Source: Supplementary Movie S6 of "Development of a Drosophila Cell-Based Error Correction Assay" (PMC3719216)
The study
The authors work with cultured Drosophila S2 cells expressing human kinesin-5 (Eg5), a mitotic motor, after RNAi depletion of the fly kinesin-5, Klp61F. Small-molecule kinesin-5 inhibitors such as STLC act on human Eg5 but are reported not to affect Klp61F. The aim is a fly-cell assay for correction of wrong kinetochore-microtubule attachments.

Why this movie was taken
To follow living cells through addition and removal of STLC. All cells shown are Klp61F-depleted; one expresses visible Eg5-mCherry, and a nearby mitotic cell does not. Cells were pre-treated with MG132 to delay them in metaphase. Upper left: GFP-α-tubulin (microtubules). Upper right: human Eg5-mCherry. Lower left: merge, tubulin green and Eg5 red. Lower right is blank. 1 μM STLC was added between 00:00 and 02:00 and washed out with fresh medium at 21:44. The printed clock, read as min:s, runs from 00:00 to 99:46 over 50 frames. Live fluorescence microscopy at room temperature; scale bar 10 μm.

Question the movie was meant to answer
How do the spindle and the Eg5-mCherry signal behave while the drug is present and after it is removed, and when do any changes occur?

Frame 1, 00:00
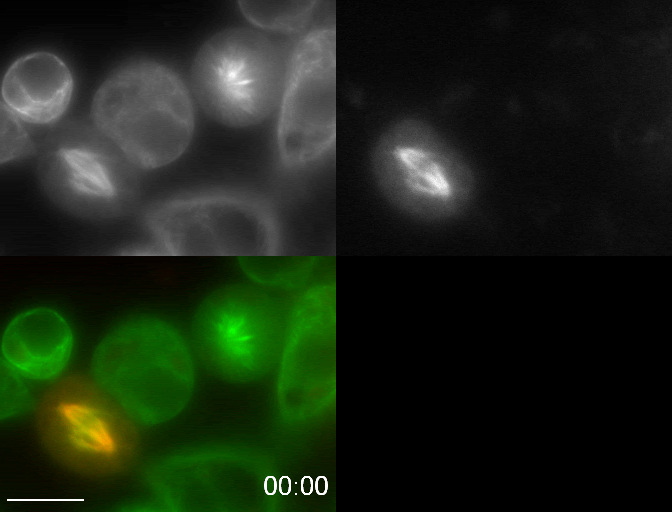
Human Eg5 is standing in for the missing fly kinesin-5, holding a bipolar spindle open in the one cell that visibly expresses it. Kinesin-5 is a four-headed motor that crosslinks antiparallel microtubules and walks toward their plus ends, sliding them apart and pushing the poles outward against inward-acting forces such as those of minus-end-directed motors. In this cell, GFP-tubulin shows a fusiform spindle roughly 9 µm long with two focused ends, and Eg5-mCherry decorates its fibre bundles, strongest toward the poles, above a dimmer soluble pool in the cytoplasm.

The neighbouring mitotic cell has no detectable Eg5-mCherry, and its microtubules radiate from a single centre, as expected of a monopolar spindle when kinesin-5 is absent. It serves as an internal reference for failed pole separation, though one image cannot exclude a bipolar spindle seen end-on. The other cells carry interphase arrays around dark areas that are probably nuclei.

MG132 blocks proteasomal destruction of cyclin B and securin, so the spindle should persist without anaphase. STLC, about to be added, binds Eg5 allosterically and, in other work, weakens its grip on microtubules. The test is whether bipolarity needs continuous Eg5 activity, and whether it returns after washout.

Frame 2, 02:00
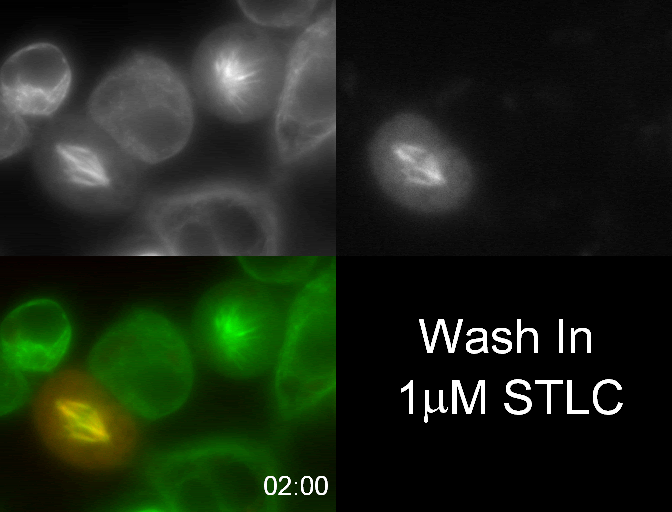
STLC is already loosening Eg5's hold on the spindle: within two minutes of the drug reaching the cells, Eg5-mCherry is dimmer on the fibre bundles and brighter in the surrounding cytoplasm, while GFP-tubulin in the same bundles stays strong and sharp. That opposite change points to motor moving from microtubules into the soluble pool. Bleaching would dim both pools, and loss of microtubules or a simple focus shift should have weakened tubulin too. The drug probably traps Eg5 in a weakly binding, ADP-bound state, as shown for this inhibitor in biochemical work. Release is partial, since the bundles remain decorated.

The spindle keeps two ends and is at most slightly shorter, roughly 8 to 8.5 µm, a difference too small to call collapse. Motor release therefore precedes any clear loss of bipolarity; the remaining Eg5 and existing microtubule crosslinks may be holding the poles apart for now. The Eg5-negative neighbour keeps its radial array.

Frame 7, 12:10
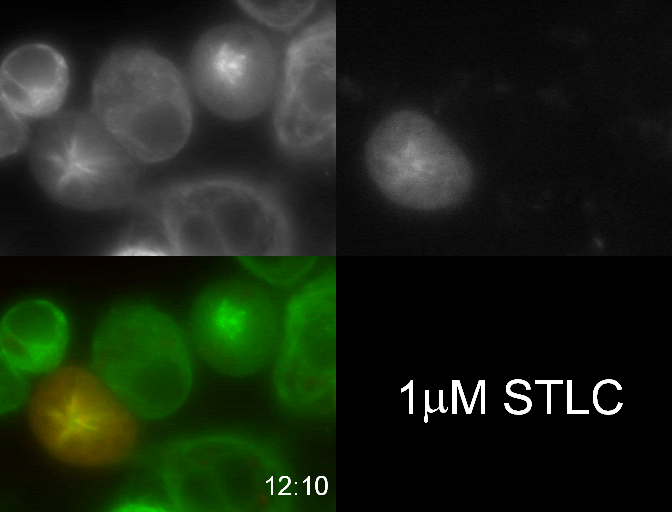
Without enough Eg5 pushing outward, the bipolar spindle collapses into a monopole. It is clearly shorter but still two-ended at 04:00, a compact cluster by 06:00, and by 08:10 a radial array whose bundles fan from one centre, a form it keeps through 12:10. Whatever held the poles apart at first resisted for only a few minutes. Inward forces probably then won, such as kinesin-14 (Ncd) sliding, dynein, or shortening of kinetochore fibres.

Eg5-mCherry fades from the bundles ahead of and during this shortening and becomes largely cytoplasmic by 06:00. A faint trace still marks the arms at 12:10, so some motor stays associated but cannot restore separation. GFP-tubulin bundles are also sparser and dimmer over a brighter cytoplasm, perhaps from microtubule loss or focus.

A spindle tipping end-on could look radial, but the progressive shortening and lasting resemblance to the Eg5-negative neighbour, which remains radial, favour true collapse.

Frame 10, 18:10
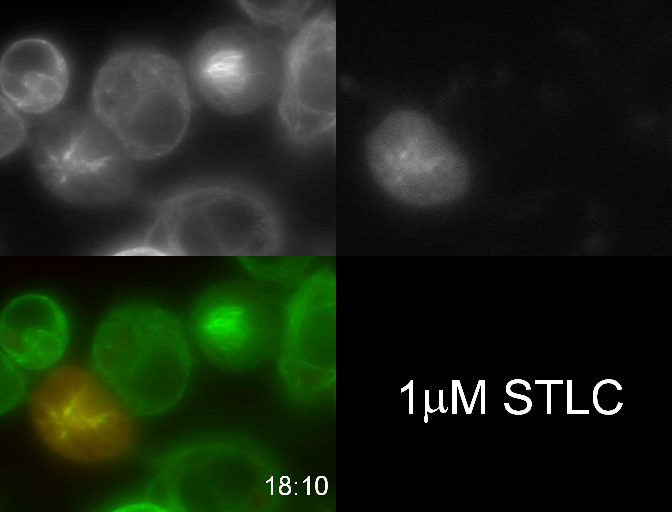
The Eg5-expressing cell stays collapsed with STLC still present: its GFP-tubulin bundles splay from one central region and never regroup into two opposed poles. The array does remodel, with bundles that are more separate and uneven by 18:10 and the longest ones lying on one side, probably through microtubule turnover and chromosome movement, although focus contributes. Eg5-mCherry remains mostly cytoplasmic with a weak trace on the arms, so the residual bound motor still does not restore pole separation.

The Eg5-negative neighbour changes more. Its compact radial cluster becomes, from 14:10 onward, a one-sided fan and then a broad set of nearly parallel bundles. A monopole turning side-on would look like this, but so could a bipolar spindle rotating into view or forming without kinesin-5. Its monopolar identity is therefore less secure than the earlier notes implied, and it is a weaker reference for the collapse.

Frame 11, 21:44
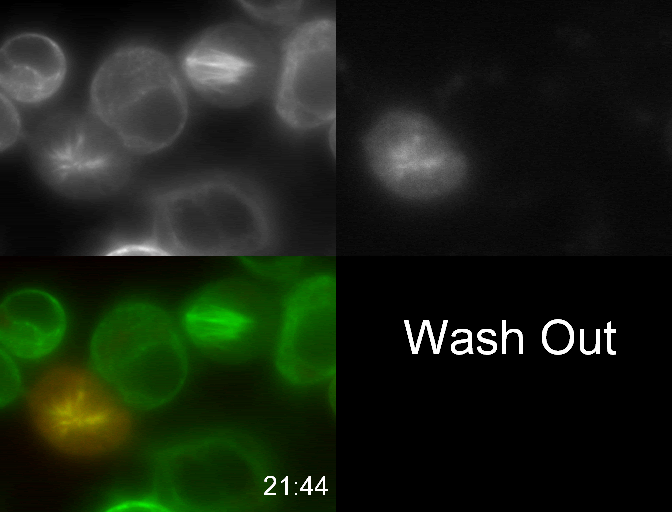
Eg5 is probably beginning to regain its hold on microtubules as STLC is washed out, before any pole separation can be seen. Eg5-mCherry marks the arms of the collapsed array about a fifth more strongly above the cytoplasm than at 18:10, while GFP-tubulin in those arms barely changes. More motor per microtubule is therefore likelier than extra polymer, although the medium change also altered focus slightly. Because STLC binds reversibly, falling drug levels would free motor heads to rebind quickly. The arms still splay from one central region, since sliding poles apart requires antiparallel overlaps that a monopole largely lacks.

The Eg5-negative neighbour changes abruptly: its array lengthens from about 6.5 to 9 µm since 18:10 and lies as near-parallel bundles, pointed at one end and broad where they meet the cortex. That could be a side-on bipolar spindle starting to elongate, perhaps supported by residual Klp61F, which STLC spares. It could equally be a monopole whose microtubules have swung to one side, as happens in kinesin-5-inhibited human cells leaving mitosis (PMC5797227). Either way, it should no longer serve as a stable monopolar reference.

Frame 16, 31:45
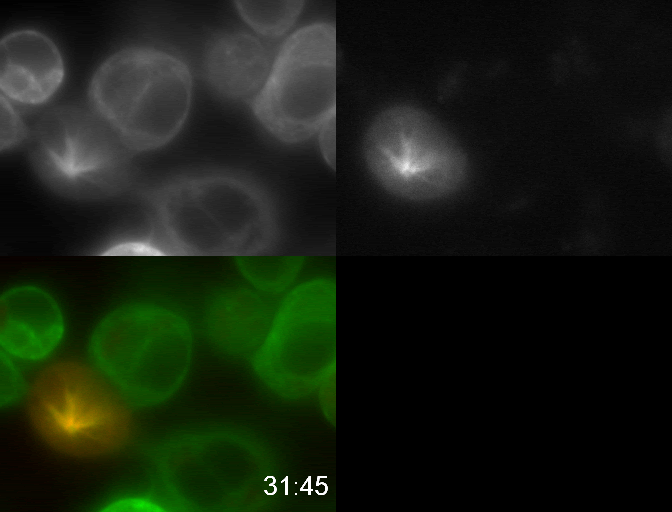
Eg5 keeps rebinding after washout, but ten minutes of recovering motor have not yet separated the poles. The loosely splayed arms gather toward one side of the cell from 23:45, and by 29:44 they radiate from a single sharp focus that persists at 31:45. Eg5-mCherry on the array is now about 60% stronger above the cytoplasm than before washout, while GFP-tubulin rises only about a tenth, so greater binding is likely and convergence explains only part. In a companion cell kept in 10 µM STLC, motor on the monopole climbs far more slowly, which points to drug removal as the main cause. Pole-focusing motors such as Ncd or dynein probably tighten the array, though tilting and focus changes contribute. Sliding may need antiparallel overlaps that this monopole has yet to build.

The Eg5-negative neighbour appears to leave mitosis. Its cone of microtubules reaches about 10 µm at 23:45 as the cell stretches over the adjacent interphase cell. At 25:44 it narrows at a waist between a diffuse lobe and a rounded body holding the rest of the cone. By 29:44 only the rounded body is clear, about 9 µm across instead of 11 to 12 µm, with diffuse tubulin and no bundles. Pinching of one cell into two would explain this, but it need not mean a bipolar anaphase: human cells with one pole can also furrow (PMC5797227). The array was already lengthening at washout, so MG132 removal is an uncertain trigger.

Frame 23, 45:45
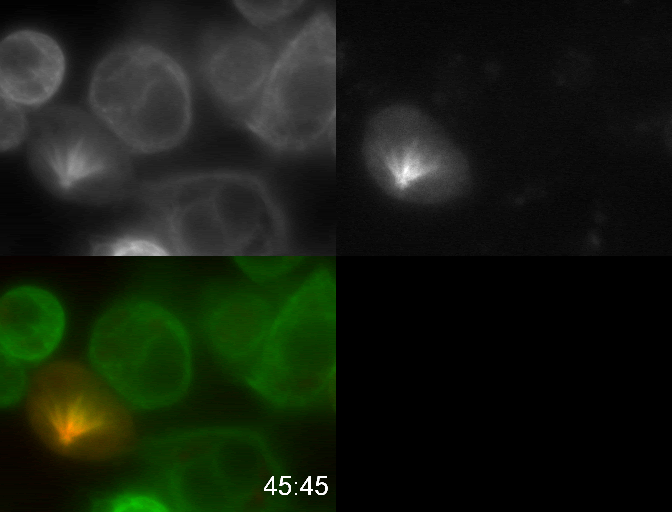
Eg5 has substantially reloaded onto the collapsed array, yet 24 minutes after washout it still has not produced two separated poles. Eg5-mCherry stands out more sharply on the arms and peaks at the focus, while GFP-tubulin there does not brighten in step. The rise in Eg5 relative to tubulin favours more bound motor, although tubulin bleaching could exaggerate it.

The array is remodelling meanwhile. A few uneven arms give way to a denser fan by 37:45 to 41:45, and its focus ends up nearer the cortex, with the arms opening across the cell. Microtubule regrowth and bundling by Eg5 could fill the fan, and chromosomes probably lie on its open side, though tilting contributes. Nearly parallel microtubules sharing one pole would give Eg5 little to slide apart, so architecture may now limit recovery more than motor binding does.

No spindle reappears in the Eg5-negative neighbour, which fits mitotic exit better than brief focus drift.

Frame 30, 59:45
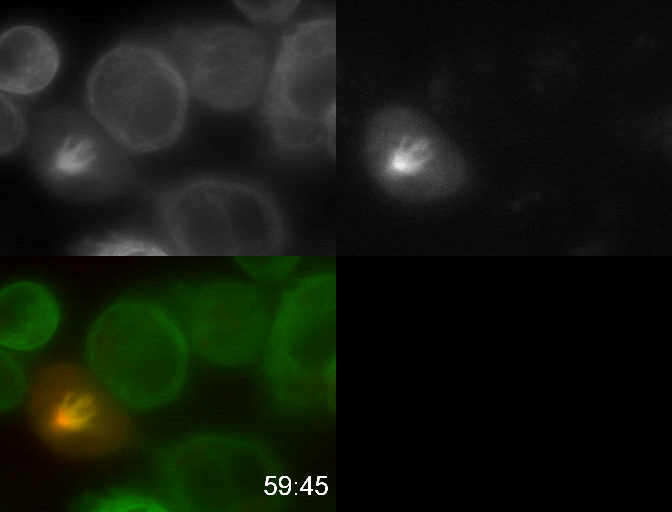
The collapsed array reorganises into something like a half-spindle, but 38 minutes after washout Eg5 has still not separated a second pole. The wide fan loses its outlying arms: the one splayed furthest to the side is still present at 49:45 and gone by 51:45. The remaining arms lie closer together as a tuft of short, distinct bundles. These may be kinetochore fibres, with chromosomes at their far ends, and Eg5 could help zip neighbouring microtubules together, although tilting could also narrow the fan.

The single focus also comes apart into two tiers. From 47:45 to 55:45 a small compact spot stays near the cortex, about 3 µm from the centre of the array and joined to it by a narrow neck, while the bundles converge on a broader zone in front of it. The spot is probably a centrosome, or an unseparated pair, that no longer gathers all the fibre ends; by 59:45 it is blurred and the broader zone dominates. Eg5-mCherry marks both and is richest where the bundles converge, while the arms carry proportionally more tubulin. Transport toward minus ends could concentrate it there, as dynein does in some vertebrate spindles, or local antiparallel overlaps could. A loosened tie between centrosome and fibres might make rearrangement easier, but there is still only one pole region.

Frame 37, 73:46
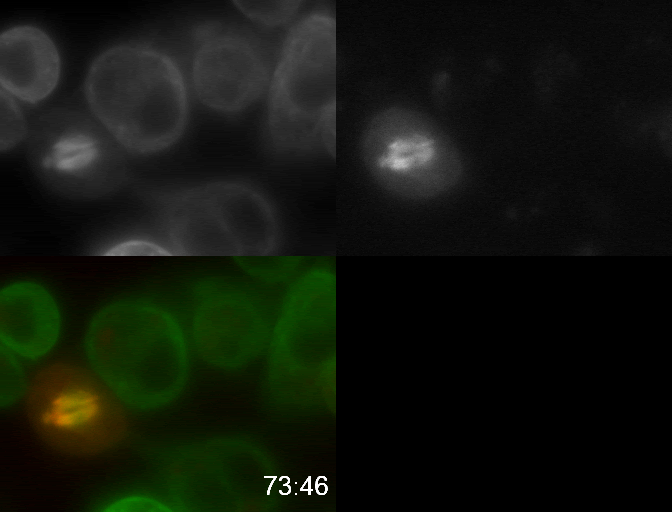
Eg5 is probably rebuilding a bipolar array at last, about 50 minutes after washout. The tuft keeps its single Eg5-rich convergence zone through 67:46, but by 69:45 its arms have drawn alongside one another. By 73:46 they form a compact barrel of nearly parallel bundles, no longer splaying from one point. Eg5-mCherry has evened out too, from a peak at one end to strong decoration along the bundles and toward both ends, as expected if motors now find antiparallel overlaps to crosslink and slide.

No two poles are seen splitting and moving apart. The probable centrosome instead reappears, from 69:45 to 73:46, as a small spot just beyond the barrel's old polar end, which stays broad rather than drawn into the spot. On the other side, the formerly open end of the fan simply closes into a compact edge, and the array remains about 7 µm long. Microtubules nucleated near chromosomes or along existing fibres could supply the opposite polarity, with Eg5 sorting them and minus-end motors gathering their ends, though a second centrosome out of focus could contribute. Both ends are still blunt, and tilting of the array could mimic part of this change.

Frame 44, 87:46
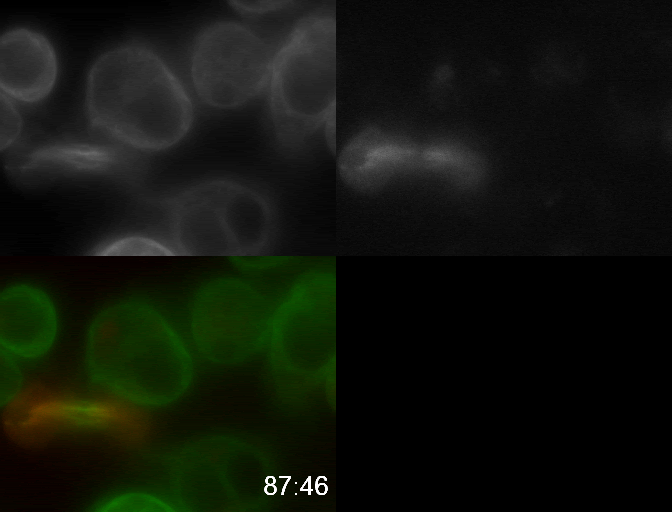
The rebuilt spindle is almost certainly bipolar, because it now carries the cell through what looks like anaphase and into cytokinesis. The barrel straightens, and by 77:46 the end opposite the old focus tapers into a second pole. Anaphase begins by 79:45: the GFP-tubulin array reaches 10 µm and then 11 to 12 µm at 81:46, from about 7 µm as a barrel, while the cell stretches and narrows at its waist. Two separating halves are hard to explain by tilting. Such an exit implies that cyclin B and securin can be destroyed again, probably because the fresh medium removed MG132, and suggests that kinetochores had attached well enough to satisfy the checkpoint, though no chromosomes are labelled.

From 79:45 Eg5-mCherry occupies both halves but leaves a gap at the midzone, where tubulin continues. A companion cell dividing without drug shows the same gap, so this is the motor's usual anaphase pattern; Eg5 may slide flanking microtubules while other crosslinkers hold the central overlap. The array peaks at about 12 to 13 µm at 83:46 and then stops lengthening. By 85:46 Eg5 has dropped on microtubules far more than tubulin has and is diffuse in both lobes, consistent with falling Cdk1 activity weakening its binding, since Cdk1 phosphorylation promotes Eg5 binding in frog extract (PMC2592692), although focus contributes. A motor-poor area in one lobe may be a reforming nucleus. Final separation is not resolved.

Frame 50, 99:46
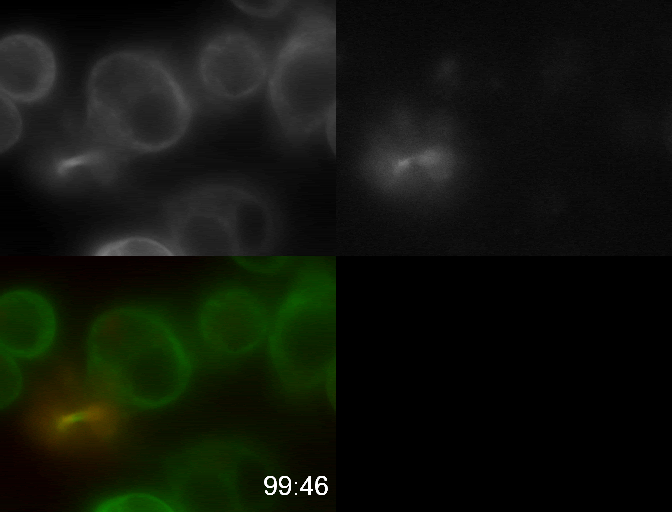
The cell is completing furrow ingression: its anaphase midzone condenses into a midbody-like bridge, so the spindle rebuilt after washout has supported division into two lobes. Most of the change comes by 93:46, as the long GFP-tubulin bundles pinch into a bow-tie and then a short, bright rod about 5 to 6 µm long, a little under half the peak anaphase length. The rod then persists, only tilting. A constricting actomyosin ring probably gathers antiparallel microtubules held by crosslinkers such as PRC1/Feo and kinesin-6, while polar microtubules disassemble.

Eg5-mCherry remains on both flanks of the rod but is weak at its centre, where tubulin is strongest. The dense overlap may exclude it, and other motors probably act there. The remaining Eg5 is diffuse in the lobes, which draw closer and round up, probably relaxing after anaphase stretch, though blur hides their edges. The bridge is still intact at 99:46, so abscission is not shown.

Drug release of Eg5 thus began within two minutes and was mostly complete by six, and collapse took about eight, whereas bipolarity needed some 50 minutes after washout.

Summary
Human Eg5 holds this Klp61F-depleted cell's spindle open by crosslinking antiparallel microtubules and pushing the poles apart. At 00:00 the spindle is bipolar and Eg5-mCherry decorates its bundles. Within two minutes of STLC exposure, motor starts shifting from microtubules to cytoplasm while GFP-tubulin stays strong. The spindle then shortens and is a radial, monopole-like array by 08:10, probably because inward forces go unopposed. It stays collapsed while the drug remains.

After washout at 21:44, Eg5 returns to the arms, and by 31:45 it stands out on one sharp focus. Bipolarity lags: the array stays one-sided through 67:46, while a small spot, probably a centrosome, partly separates from the converging bundles. A compact barrel forms by 73:46 and gains a tapered second end by 77:46. Elongation from about 7 to 12 µm by 83:46 looks like anaphase, followed by a furrow and a midbody-like bridge still intact at 99:46. Motor binding thus recovers well before architecture, probably because a monopole offers few antiparallel overlaps for Eg5 to slide.

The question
The movie answers this clearly for the Eg5-expressing cell. Eg5 begins leaving microtubules by 02:00 and reaches its low by 06:00, bipolarity is lost between 04:00 and 08:10, and the collapsed state persists through 18:10. Eg5 rebinding probably begins around 21:44 and is obvious by 31:45; a barrel forms by 73:46, and elongation from 79:45 strongly supports bipolarity.

The cause is better supported by companion movies than by the neighbour here. In cells not described as Klp61F-depleted, 1 μM STLC does not collapse the spindle, even though it lowers Eg5 on it. A Klp61F-depleted cell kept in 10 μM STLC collapses and stays one-sided for an hour. These are single examples, and some motor slowly returns to that monopole despite the drug, so not every rise in Eg5 reports drug removal. The Eg5-negative neighbour is a weak control: radial at 00:00, near-parallel by 18:10, elongating by 21:44 and apparently out of mitosis by 29:44. Focus and bleaching also limit intensity comparisons. Error correction itself is not shown, because chromosomes and kinetochores are unlabelled.

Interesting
1. The second pole appears on the open side of the fan (67:46 to 77:46), while the probable centrosome remains beyond the old end. Bipolarity might arise from microtubules made near chromosomes and sorted by Eg5. Confidence is low to moderate, since a second centrosome could be out of focus. Test: image centrosome and chromosome markers in three dimensions, with and without augmin depletion.

2. Eg5 concentrates where the monopole's bundles converge, relative to tubulin (31:45 to 67:46), then evens out along the barrel. The enrichment is fairly secure; its cause, minus-end transport or local antiparallel overlaps, is a guess. Test: deplete dynein or Ncd, and track single Eg5 molecules.

3. The Eg5-negative cell's array becomes a cone, lengthens from about 6.5 to 10 µm between 18:10 and 23:45, and the cell then seems to pinch into two unequal-looking parts. This could be anaphase of a spindle supported by residual Klp61F, or exit and furrowing from a monopole, as known in kinesin-5-inhibited human cells (PMC5797227). Confidence that it left mitosis is moderate; confidence in either route is low. Lengthening was under way by the washout frame, so loss of MG132 may not be the trigger. Test: measure Klp61F in single cells while imaging poles and chromosomes, keeping MG132 through washout to separate spindle recovery from mitotic exit.

